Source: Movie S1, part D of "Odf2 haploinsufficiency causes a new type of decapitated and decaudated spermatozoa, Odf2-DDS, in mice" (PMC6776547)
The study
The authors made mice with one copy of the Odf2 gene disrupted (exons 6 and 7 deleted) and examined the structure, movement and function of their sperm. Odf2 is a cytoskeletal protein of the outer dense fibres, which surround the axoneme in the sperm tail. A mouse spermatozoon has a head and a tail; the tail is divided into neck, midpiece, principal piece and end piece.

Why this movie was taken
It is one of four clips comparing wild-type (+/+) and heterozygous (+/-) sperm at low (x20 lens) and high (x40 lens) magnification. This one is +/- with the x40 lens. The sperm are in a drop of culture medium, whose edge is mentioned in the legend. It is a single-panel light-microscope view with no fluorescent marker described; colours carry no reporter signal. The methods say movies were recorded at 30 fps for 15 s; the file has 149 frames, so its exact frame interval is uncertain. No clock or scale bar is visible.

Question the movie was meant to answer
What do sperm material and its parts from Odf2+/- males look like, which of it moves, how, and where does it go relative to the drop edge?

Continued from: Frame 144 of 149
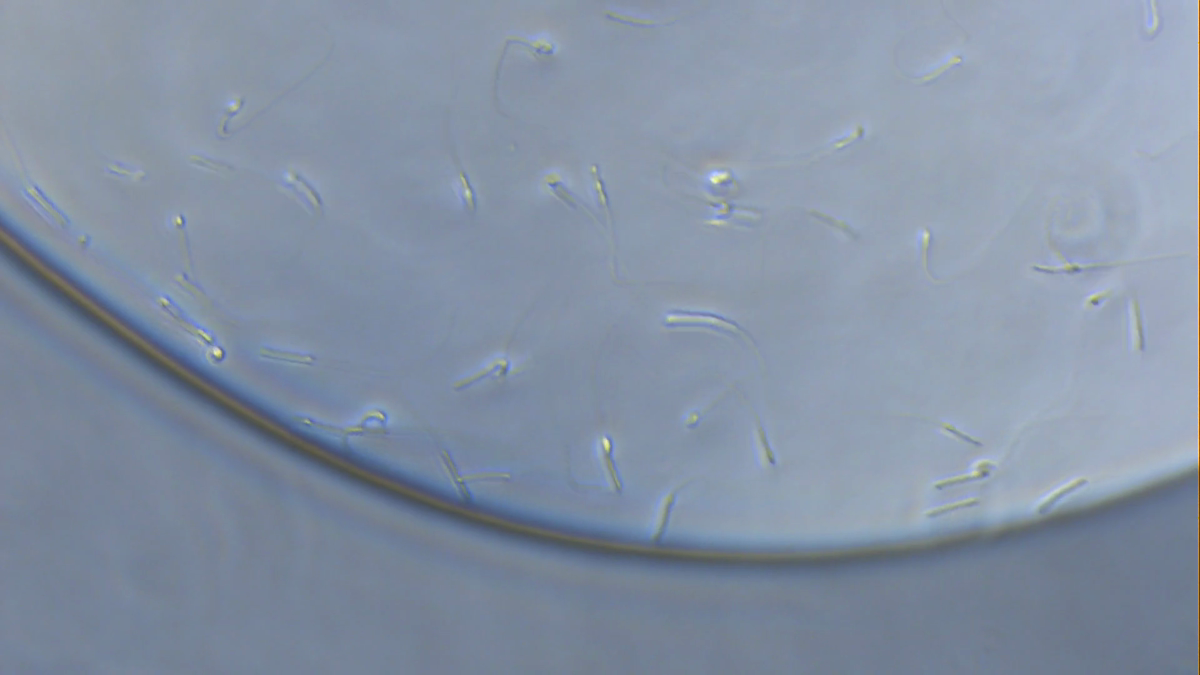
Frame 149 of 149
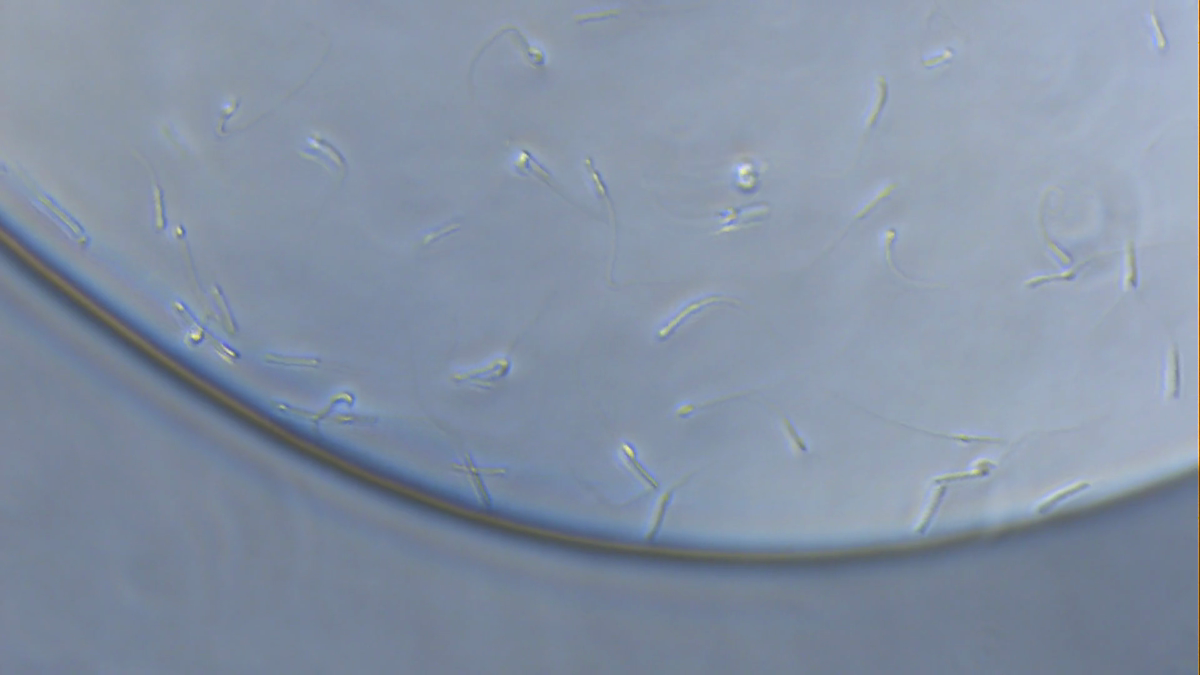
The last frames again show tails that bend well but differ in thrust. The curved long tail arcs more strongly, its tip swinging back edgeward; since frame 39 its heading has turned through about a full circle, so much of its swimming has gone into a loop. The freely swimming rod that earlier curled travels farther, still arched, with its thread trailing. A rod beside the turning knobbed piece reverses its slant through upright, and another beside the beaded rod shortens and turns nearly flat; both are probably beating, the second partly tilting.

The coiled cell changes from bright spot to ring-like form, and a gap now separates it from the turning knobbed cell, so their longer contact was not a lasting attachment. The stuck mid-drop fold briefly shows two arms, but a rod had just crossed its knob, so a passing cell is likelier than an opening fold.

The hooked fold keeps shifting along the edge, shape intact, so it is not firmly anchored. To the end, no fold clearly opens and none crosses the boundary: impaired form coexists with working motors.

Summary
These Odf2+/- sperm are mainly seen as short rods, probably midpieces, with thin trailing threads, probably principal pieces. Recognisable heads are hard to find. Dynein motors still bend many tails, and outer dense fibres normally stiffen and protect the axoneme that they move. With the frame interval uncertain, the clip lasts about 5 s at 30 fps or 15 s if it spans the stated recording; the two companion clips checked also have about 150 frames, which favours 15 s.

Rods swim and reverse curvature by frame 15, folded tails travel bend first by frame 27, and bends reverse in one thread between frames 43 and 53. A compact knob-ended sperm crosses most of the field, about 17 rod lengths, and stalls within a rod length of the drop edge by about frame 121. Others circle: the curved long tail turns through about a full circle between frames 39 and 149, a short bright tail closes a loop between frames 45 and 107, and a knobbed piece rotates nearly in place. Overlaps mostly separate, including the coiled piece and its neighbour (frames 107–121). Two knobbed or kinked pieces stay put throughout. A hooked one drifts along the edge by about four rod lengths, keeping its shape. No fold clearly opens.

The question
The movie answers this largely. The material looks mostly like headless tails, several kinked, coiled or knobbed (frames 1, 67, 101, 149). Tails move by bending and many advance rod first or knob first; others circle, pivot in place or stay stuck. They swim inward, toward the edge and along it, in differing directions (frames 84, 91, 101). A few reach the edge and none is seen to cross it. Several edge pieces share one direction on each stretch, so drift may contribute there.

The companion clips help. In the +/- low-magnification clip, many separate hook-shaped heads lie almost motionless; in the +/+ high-magnification clip, sperm pack into a dense band along the drop edge, which is absent here. So heads and motile tails are found apart in this genotype. The movies cannot show when or how they parted, nor that one Odf2 copy is the cause in every cell. Other work agrees on the tails: mice highly chimaeric for an Odf2 gene-trap allele had over 50% bent-tailed sperm with abnormal motility (PMC2894780). Coarse timing leaves beat frequency unmeasured.

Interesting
1. Knobbed or folded tails swim, often bend first, and one goes far (frames 1–121). In Odf4-null mouse sperm, hairpin tails hold a large cytoplasmic droplet in a midpiece that does not beat, while the principal piece drives them backward (PMC9941515); the knobs here may be similar. I am confident of the travel. I am unsure which doubled pieces are folded, since the curved tail's single rod also looks doubled in some frames (34–38, 140–144). Droplet and annulus labelling, then electron microscopy of the same cells, would test this.

2. Several tails circle or turn on the spot instead of progressing (frames 15–149). An asymmetric waveform, perhaps from uneven fibres, could explain it; tethering could explain the slow ones. I am sure of the turning, not its cause. Waveform tracking on non-stick surfaces, and demembranated tails given ATP, would separate these.

3. A hooked piece travels along the edge with its shape intact, in the same direction as nearby rods (frames 1–149). This could be boundary-following swimming or flow; stuck folds nearby do not exclude flow. I am sure of the displacement, unsure of its cause. Beads and immotilised sperm in the same drop would distinguish them.

